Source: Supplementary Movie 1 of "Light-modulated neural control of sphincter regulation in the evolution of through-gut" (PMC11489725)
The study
The authors work with transparent sea urchin larvae, whose gut runs from mouth through esophagus, stomach and intestine to anus, with ring muscles (sphincters) between parts: cardiac, pyloric (stomach to intestine) and anal. They ask how the sphincters are controlled, using light exposure, neurotransmitters, inhibitors and gene knockdown, mostly scored in fixed, antibody-stained larvae.

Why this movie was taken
It is the live view that goes with the basic description of the gut under artificial sunlight. One larva is seen from the side in transmitted light, in a single panel, with no fluorescent marker; colours are those of the specimen. No drug or knockdown is mentioned. Larvae in this part of the study were kept without food. The paper names stomach, intestine and anus in the matching lateral view, but the frames carry no labels, clock or scale bar. Frame interval, total duration and the moment the light came on are not stated; many frames are repeats.

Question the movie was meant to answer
What do the gut compartments and their openings do over time in a living larva, and where and when does anything change?

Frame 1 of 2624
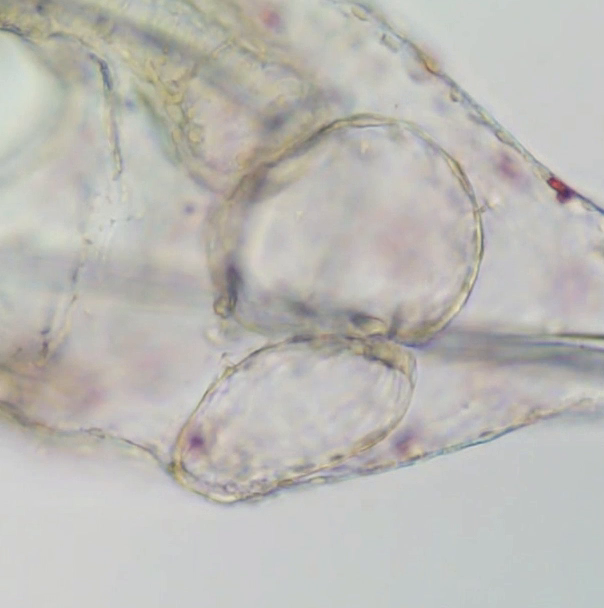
This sea urchin larva has a one-way gut suspended in a clear, fluid-filled body cavity. The esophagus descends to a rounded stomach, and the stomach bends back onto an oval intestine that meets the epidermis at the anus. Rings of contractile cells, the cardiac, pyloric and anal sphincters, separate the parts. In feeding larvae generally, the esophagus pushes food inward by muscular contraction, cilia stir it in the lumen, and the sphincters hold it for digestion and then let it pass. Earlier work on sea urchin larvae links light to pyloric opening through serotonin and nitric oxide. Here, artificial sunlight is paired with an unfed gut, so any opening need not be triggered by a meal.

At this moment the gut appears to be holding its compartments apart. Stomach and intestine are both distended, with thin epithelia around lumens free of obvious food, as expected without feeding. They press together where the stomach floor is folded and the adjoining intestinal wall is thickened, probably the pylorus; no clear channel joins the lumens, so it is probably shut, though an opening outside this focal plane could be missed. The intestine's far end lies against the epidermis with an unbroken outline, suggesting a closed anus. One still cannot reveal contractions, ciliary flow or whether the light is on.

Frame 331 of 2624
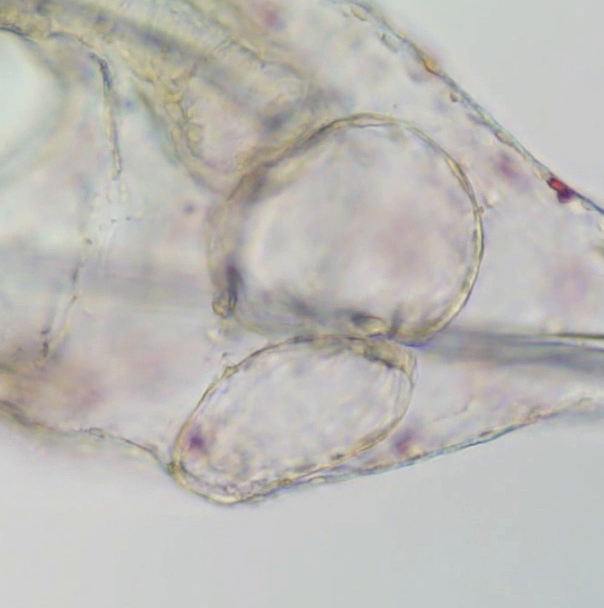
The gut is holding steady: stomach and intestine keep their distension and separate lumens, with no sign of emptying or filling. The folded stomach floor and the thickened intestinal wall stay pressed together without a visible channel, and the intestine's end against the epidermis keeps its unbroken outline. This fits pyloric and anal sphincters that remain closed, probably by sustained contraction of their ring cells, although a passage outside the focal plane could still be missed.

The stomach wall shows no travelling constriction, so muscular squeezing is not visibly moving its contents. Tiny specks in the stomach lumen differ between moments, which might reflect stirring by cilia, but they are too faint to track as a flow. Because the light's onset is unknown and some frames are repeats, this stillness could be a resting state or a delay before a light response; it does not show that the gut is insensitive to light.

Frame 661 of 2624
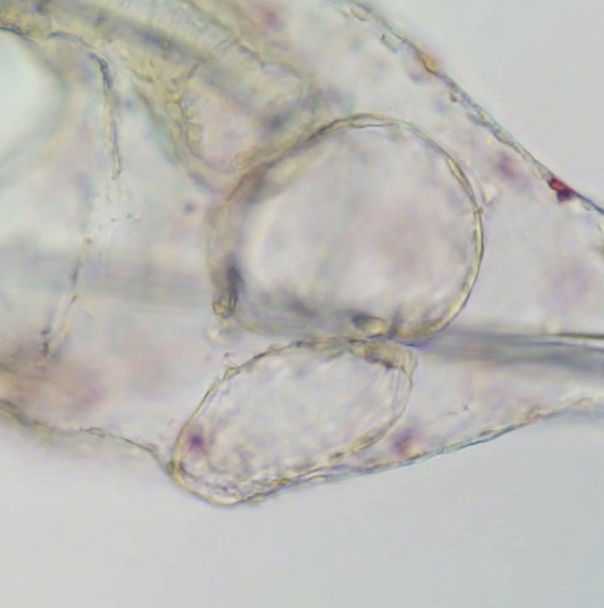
The intestine is starting to lose girth while the stomach holds still. From roughly frame 500 to 550 onward its wall facing the stomach eases inward, and by now the organ is about 4% narrower at mid-length. Near the pylorus the opposite wall is just beginning to follow. The epithelium stays smooth, so this may be the first slackening of a filled sac or the start of a slow contraction. The anal end keeps an unbroken outline, but falling volume means a closed anus can no longer be assumed; a narrow leak outside this plane would look the same.

The stomach outline barely changes. Small refractile particles above its floor come into focus, wander up and back within one small patch, then blur away, and a speck near the roof also stays in its own neighbourhood. Weak local stirring by the gut cilia is a likely cause, although passive drift is possible; nothing here shows a circulation through the whole stomach. Without food, the particles could be shed cell debris.

None of them is seen entering the intestine, and the folded stomach floor and thickened intestinal wall still meet without a visible channel. The pylorus therefore still looks closed.

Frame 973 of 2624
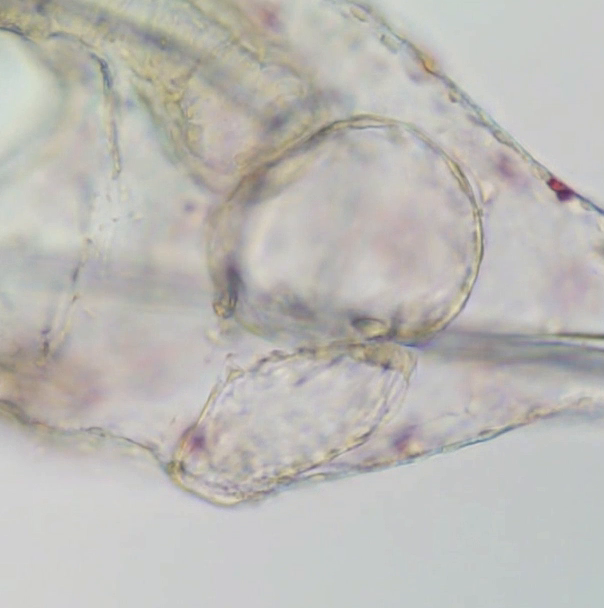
The intestine is now clearly shrinking while the stomach keeps its size. At mid-length it is about 11% narrower than at the start, and the retreat has an order along the organ. The wall facing the stomach draws in along most of its length and becomes scalloped. The wall facing the outer epidermis pulls away near the pylorus first, where it folds into parallel creases and widens the body-cavity space; at mid-length it has only begun to move, and at the anal end it has hardly moved. Creasing and bulging cells suggest that an epithelium stretched by fluid is slackening, or that contractile cells are gathering it. No narrow constriction travels down the organ, but a start at the pyloric end would suit fluid being displaced toward the anus. Alternatively, the anal end may lag because it is tied to the epidermis.

The fluid probably leaves through a relaxed anal sphincter. The authors describe this movie as the intestine contracting when the anus opens, yet no anal gap or expelled material is resolved in this plane. Backflow into the stomach is less likely, since its outline does not expand and the pylorus shows no clear channel. The two compartments can therefore change volume separately. Whether light triggered this remains unknown.

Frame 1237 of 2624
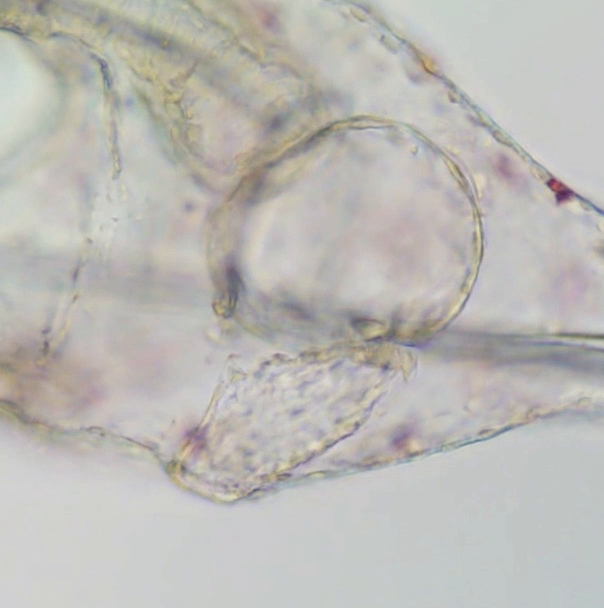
The intestine is now losing volume at its fastest so far, while the stomach holds its size. At mid-length its width falls from about 89% to 75% of the starting value. The wall facing the outer epidermis keeps retreating near the pylorus, where the creases gather into one beaded edge and leave a pointed corner at the junction. The retreat now also takes in the middle of the organ and starts toward the anal end, so the narrowing is spreading from pylorus to anus. The corner and the one opposite look like places where the gut is held while slack wall withdraws between them, perhaps by attached mesenchymal or contractile cells.

The wall now looks densely mottled and knobbly. Its cells are probably becoming thicker and more crowded as the stretched sheet recoils, though active shortening could add to this. The epidermis around the anal end also flattens slightly, which fits falling pressure inside. Loss through the anus remains the likeliest route, but no opening or expelled fluid is visible, and absorption across the wall is possible.

A small particle appears near the stomach's upper wall, but nothing crosses the pylorus, which still shows no channel.

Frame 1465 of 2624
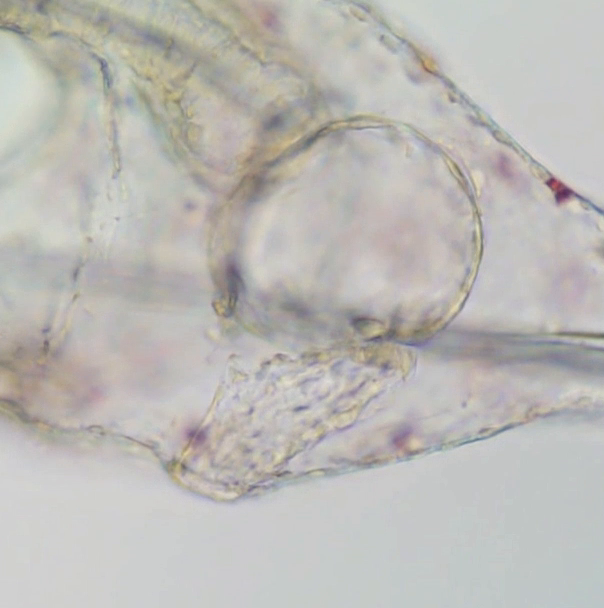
The intestine continues to deflate, and its wall now crumples as well as retreating. The side facing the outer epidermis moves gradually inward, widening the body-cavity space, and its beaded edge becomes thicker and uneven, with steps toward the anal end. Over the face of the organ, the scattered mottling turns into streaks and creases running roughly from pylorus to anus. That pattern fits a sheet losing girth faster than length, because both ends stay anchored at the stomach and epidermis. Falling internal pressure probably lets the epithelium buckle, although circumferential shortening of its cells or surrounding contractile cells would give similar creases.

The stomach keeps its rounded, taut outline and no channel appears at the pylorus, so the stomach is not visibly refilling the intestine. Slow loss through the anus remains plausible, but still no opening or outflow is visible.

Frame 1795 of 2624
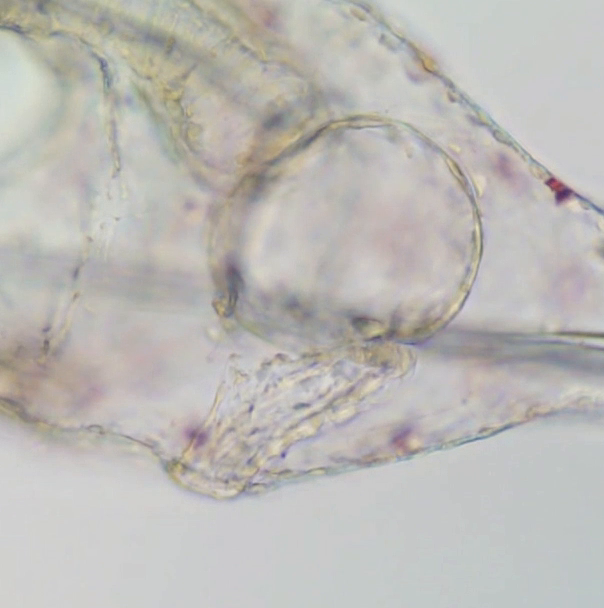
The intestine is still narrowing, but more slowly than before, as it turns from a sac into a narrow, thick-walled tube. Its width at mid-length falls by only about 5% of the starting value over this interval, to roughly 62%, and the pyloric part has nearly stopped moving. Most of the remaining retreat is in the middle and anal parts of the wall facing the outer epidermis, so the body-cavity space reaches almost to the anal attachment. That wall has become a thick, knobbly band with a second, roughly parallel line inside it, probably the inner surface of the epithelium or a deep fold. If it is the inner surface, cells once stretched thin are becoming taller as their area shrinks, which a slackening sheet would do at constant cell volume. Active shortening remains possible, but no narrow constriction travels along the organ.

The pyloric and anal ends stay anchored, and creases between them lengthen and merge. The stomach keeps its taut outline, and nothing visibly crosses the pylorus, so the intestine is still losing volume without evident replacement. Anal leakage remains likely, but neither an opening nor outflow is visible.

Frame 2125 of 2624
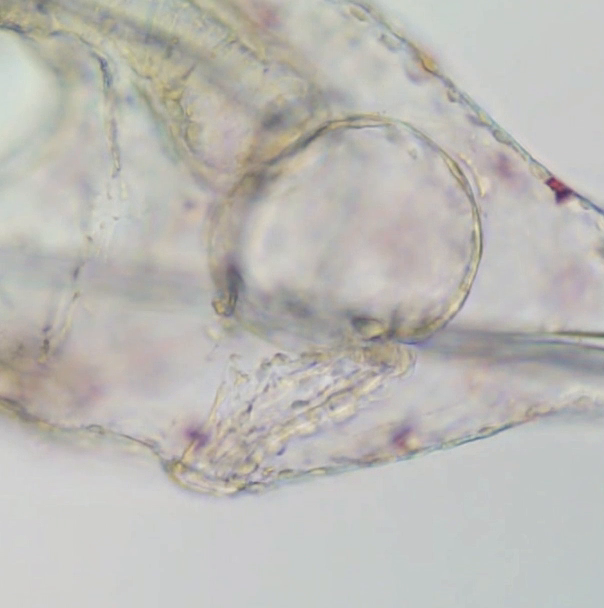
The intestine has almost finished narrowing: its mid-length width falls by only about 2% of the starting value over this long interval, so the earlier slowing continues. Its wall facing the outer epidermis draws in a little further, mainly toward the anal end, where the epidermal bulge also flattens slightly. This fits a passive process nearing its end: as the stretched epithelium recoils, the pressure that would drive fluid out falls. A contraction reaching its limit could slow in the same way.

The line inside the retreating wall persists and runs alongside its beaded outer edge for most of the organ's length. That favours a thickened epithelium seen in profile, with the line as its inner surface, although a stable lengthwise fold remains possible. The intestine shows no rebound or refilling.

The stomach stays round and taut, with no visible channel at the pylorus, so it still holds its contents separately. The anus shows neither a clear opening nor outflow, leaving the fluid's exit route inferred.

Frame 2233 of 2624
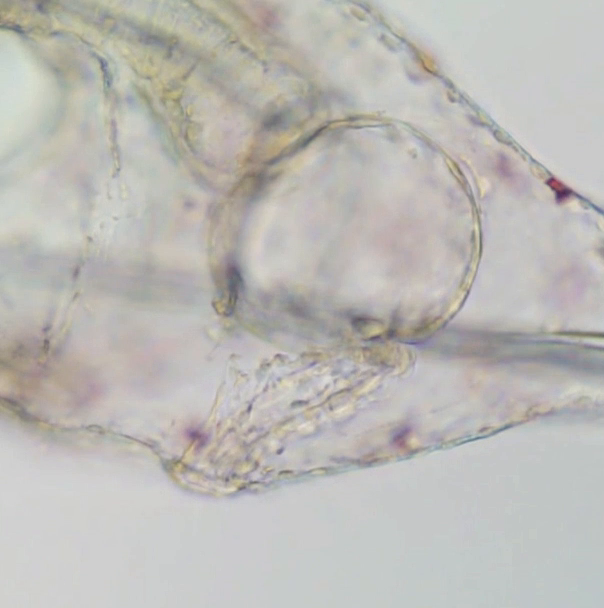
The intestine is still tightening, but only slightly, so its collapse continues to level off. Its wall facing the outer epidermis draws in a little further near the anal end, and the cells along its edge bulge as rounder, more separate knobs. This suggests that cells released from stretch are still crowding and rounding at their outer surfaces, although contraction could bunch them too. A small dark body that had been sitting on the wall's outer edge near the anal end now stands out from it beside a pale knob, as the wall withdraws behind it. It is probably a mesenchymal cell lying on the gut's outer surface, or a bit of wall; nothing shows it to be expelled gut content.

The line inside the wall keeps its course, and the intestine neither rebounds nor refills, which argues against a brief contraction and relaxation cycle over this period. The stomach remains taut, with no visible channel at the pylorus. The anus still shows no clear opening or outflow.

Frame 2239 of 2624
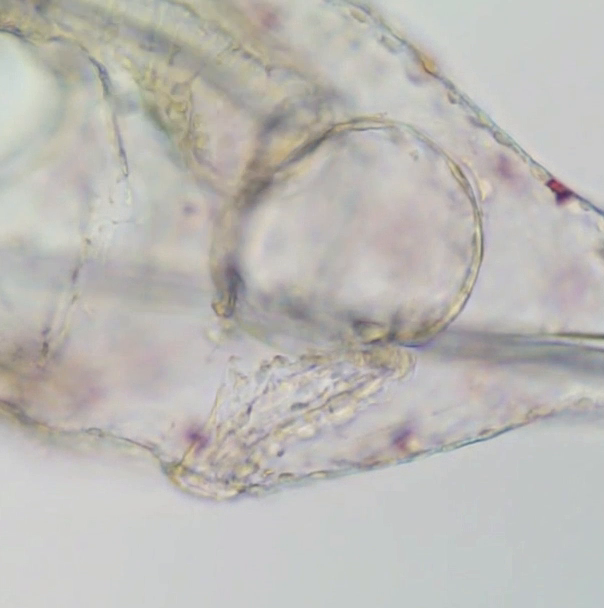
The esophagus is making a quick movement, probably a muscular contraction, while the intestine holds its collapsed shape. Within a few frames, far faster than the intestinal collapse, the lower esophagus changes from a rounded pouch to a more angular one. Its wall on the oral side draws toward the stomach, its lumen narrows, and the lining bunches into thicker folds. In sea urchin larvae generally, muscle cells wrapped around the esophagus produce such contractions during swallowing, and troponin is needed for it (PMC5341096); here they may be active without food.

The pull reaches well beyond the foregut. The stomach's wall beside the cardiac junction looks straighter, and the whole stomach, the intestine and its anal end shift the same way by roughly half as much as the esophageal wall. The skeletal rod and the epidermis move a little less, so the larva's body is being rocked by the contraction while the gut also slides slightly within it. A thin strand of tissue in the body cavity near the mouth shifts too. No bolus and no clear cardiac channel is visible, so this need not be a completed swallow. The pylorus and anus are carried along without any visible change of shape, so the contraction itself appears confined to the foregut.

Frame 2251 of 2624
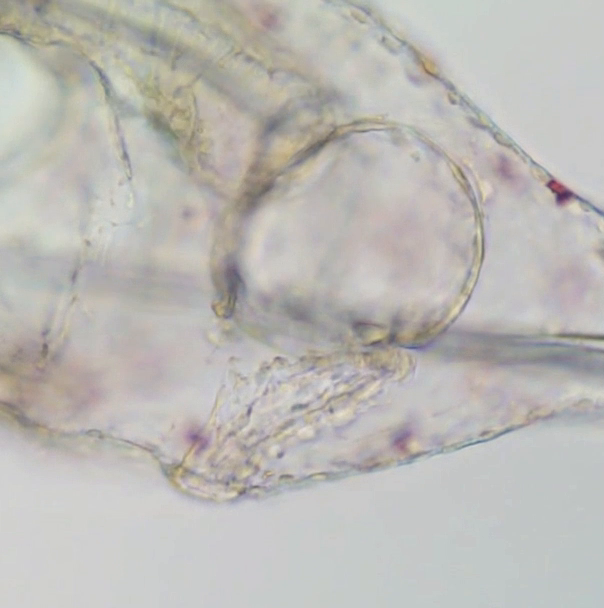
The esophageal contraction is still under way and deepening, with no relaxation yet. The oral-side wall of the lower esophagus keeps drawing inward and toward the stomach in successive steps, roughly doubling its displacement. Its lining crumples into tighter, knobbly folds that project into a lumen already losing its rounded shape. This is what a soft epithelium would do if the muscle cells around it shortened and left its inner surface with excess area; a pull from tissue near the mouth is a less likely alternative.

The strand in the body cavity moves further in the same direction, and the stomach shifts further away from the mouth as its wall beside the cardiac junction flattens a little more. The stomach is therefore probably being pushed rather than contracting itself. The intestine, pylorus and anus slide the same way, less far than the esophagus but more than the skeletal rod, and without reshaping. Mechanical coupling thus carries the hindgut, while the active movement stays in the foregut. No channel opens at the cardiac junction and no material is seen entering, so swallowing is not shown.

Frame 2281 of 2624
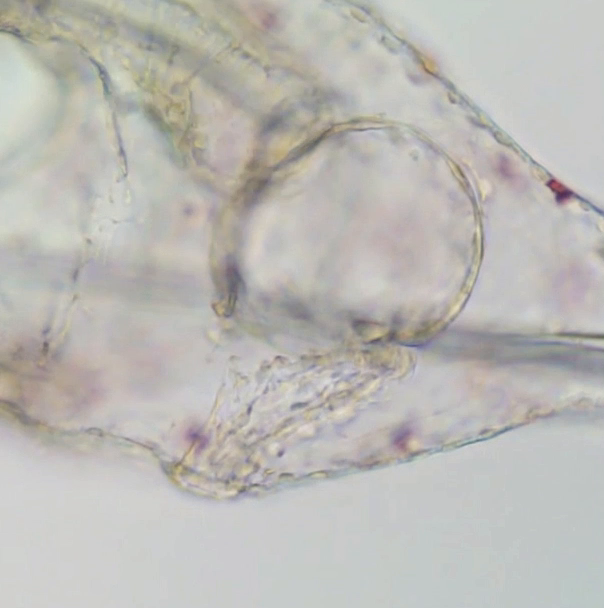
The esophagus tightens once more and then begins to relax. It first holds its contracted shape, then draws its oral-side wall a further step toward the stomach, reaching its deepest squeeze around frames 2266 to 2271. Over the last ten to fifteen frames it gives back about half of that movement: the wall moves back toward the mouth, the folded lining spreads apart, and the lumen beside the cardiac junction widens again. The muscle cells around the esophagus probably pull a second time before letting go, after which stretched tissue and body-cavity fluid push the wall outward. The hold may be partly repeated frames, so its duration is uncertain.

The strand in the body cavity, the stomach and the whole hindgut follow both movements, further away with the extra squeeze and back with the release. This is expected if all of them are displaced by the same contraction.

This reversal supports a brief foregut contraction, unlike the intestine's slow, so far unreversed collapse. The stomach stays taut, and no material is seen crossing the cardiac junction, so a swallow is still not shown. The intestine, pylorus and anus move as a block and do not visibly change shape.

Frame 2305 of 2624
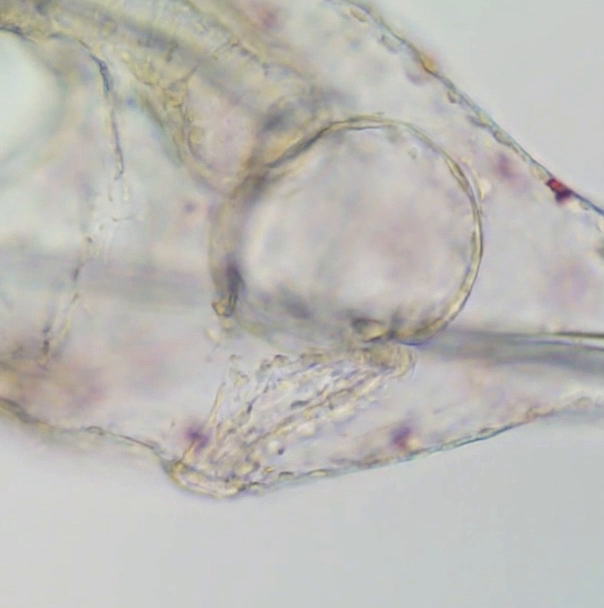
The esophagus has finished most of its relaxation and is settling back into a rounded pouch. The recoil continues smoothly through the first part of the interval and then levels off. The oral-side wall of the lower esophagus bows outward into a continuous curve down to the cardiac junction, its bunched lining flattens against that curve, and the lumen reopens. The muscle cells have probably stopped pulling, leaving elastic tissue and luminal fluid to restore the shape. A fading recoil of this kind suits passive return better than a second active movement.

The strand in the body cavity drifts back toward the mouth, and the stomach, intestine and anal end slide back the same way, which supports the earlier view that all were displaced by the foregut. No material crosses the cardiac junction, so the cycle may have been an empty squeeze. The intestine keeps its collapsed shape and the pylorus and anus do not visibly open, so foregut relaxation is not accompanied by hindgut refilling.

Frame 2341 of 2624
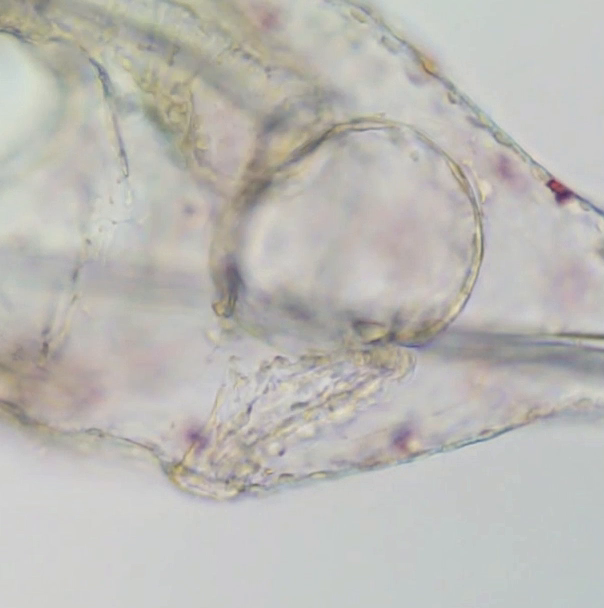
The esophagus is contracting a second time, which makes the first squeeze look like part of repeated foregut activity. It stays relaxed as a rounded pouch for nearly the whole interval, then changes abruptly at the very end. The oral-side wall of its lower part pulls in toward the stomach and straightens, the lining bunches into thick folds, and the lumen narrows to an angular shape. The strand in the body cavity shifts the same way, and the stomach's wall beside the cardiac junction flattens slightly, as before.

Returning to the same shape suggests that the same circumesophageal muscle cells are firing again, probably in spontaneous or nerve-driven bouts that need no food. Two contractions cannot establish a rhythm, and repeated frames make the rest period uncertain. No material crosses the cardiac junction. The stomach, the collapsed intestine and its anal end are again carried the same way without changing shape, so these squeezes move the whole gut but still look like contractions of the foregut alone.

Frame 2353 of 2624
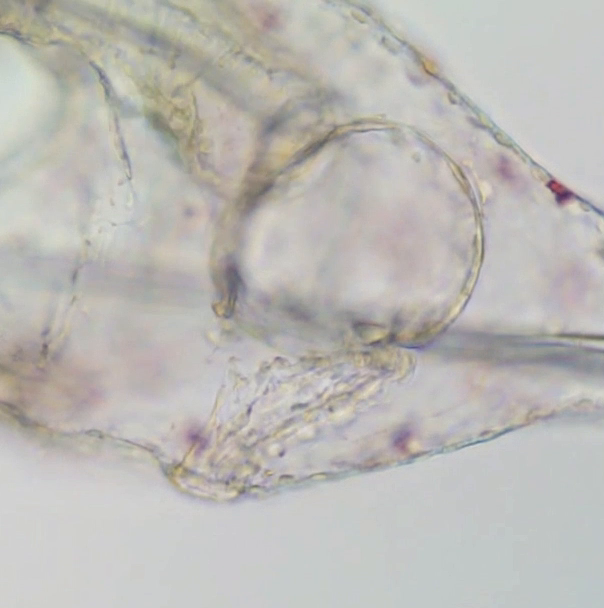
The esophagus is still tightening in its second squeeze and has not begun to relax. The folded lining of its oral-side wall moves further toward the stomach, mostly in the later part of the interval, and narrows the angular lumen above the cardiac junction a little more. The muscle cells around the esophagus are therefore probably still shortening after the quick onset, repeating the first squeeze's abrupt start and slower deepening. That repeated course fits the same muscle cells being activated again, although it does not show whether nerves or the muscle itself sets the timing.

The strand in the body cavity again shifts with the wall, and the stomach is nudged slightly away from the mouth without losing its taut outline. The intestine and anal end slide the same way by a smaller amount. No material crosses the cardiac junction, so transport is still not shown. The intestine keeps its collapsed shape and neither pylorus nor anus visibly opens, so the hindgut has been moved by this squeeze but has not responded with a movement of its own.

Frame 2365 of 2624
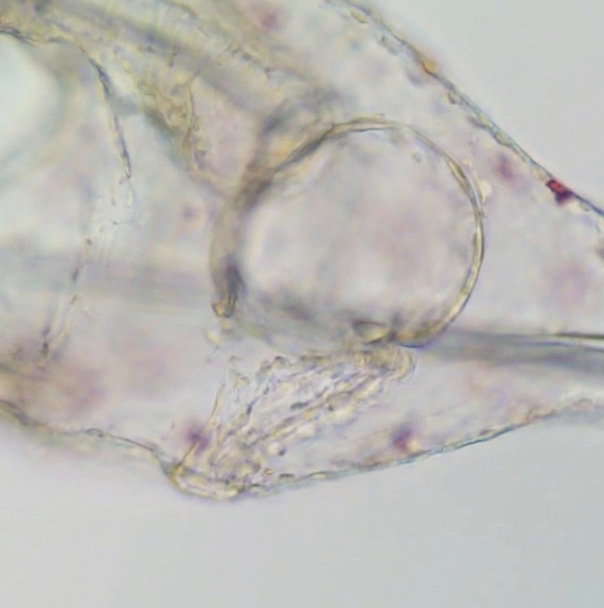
The esophagus reaches the deepest point of its second squeeze early in this interval and is now letting go, though only partly. After tightening slightly further and holding, the oral-side wall of the lower esophagus moves back toward the mouth by about a third of its displacement, and the lumen above the cardiac junction widens a little. The lining still bunches into folds and the lumen stays angular rather than returning to a rounded pouch. The surrounding muscle cells are probably losing tension, so elastic tissue and trapped fluid can start pushing the wall outward. Alternatively, some cells may have released while others still hold.

The strand in the body cavity, the stomach and the anal end of the gut all begin to return in the same proportion, as expected for tissues displaced by the foregut rather than moving on their own. No material visibly crosses the cardiac junction, so a swallow is still not shown. The intestine keeps its collapsed shape, and the pylorus and anus show no visible opening.

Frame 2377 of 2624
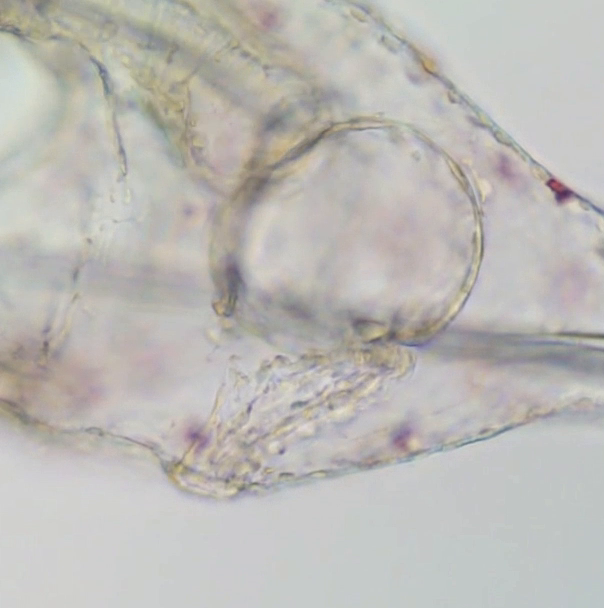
The esophagus is relaxing further from its second squeeze. Most of the movement comes early, as quickly as the squeeze began, and then levels off. The oral-side wall of the lower esophagus moves back toward the mouth, its folded lining spreads into a smoother curve, and the lumen above the cardiac junction becomes wider and rounder. The strand in the body cavity shifts the same way. Both walls of the stomach move back together with the intestine and anal end, and the wall beside the cardiac junction also eases outward. The stomach is therefore probably sliding home and regaining its shape as the push on it is removed.

As after the first squeeze, recoil that slows as it proceeds fits muscle cells releasing tension and elastic tissue reopening the lumen, although muscle tension could also be fading gradually. Some folds remain, so recovery is incomplete. No material visibly crosses the cardiac junction. The intestine keeps its collapsed shape, and neither pylorus nor anus visibly opens, so this second cycle also looks like foregut activity that passively shifts the rest of the gut.

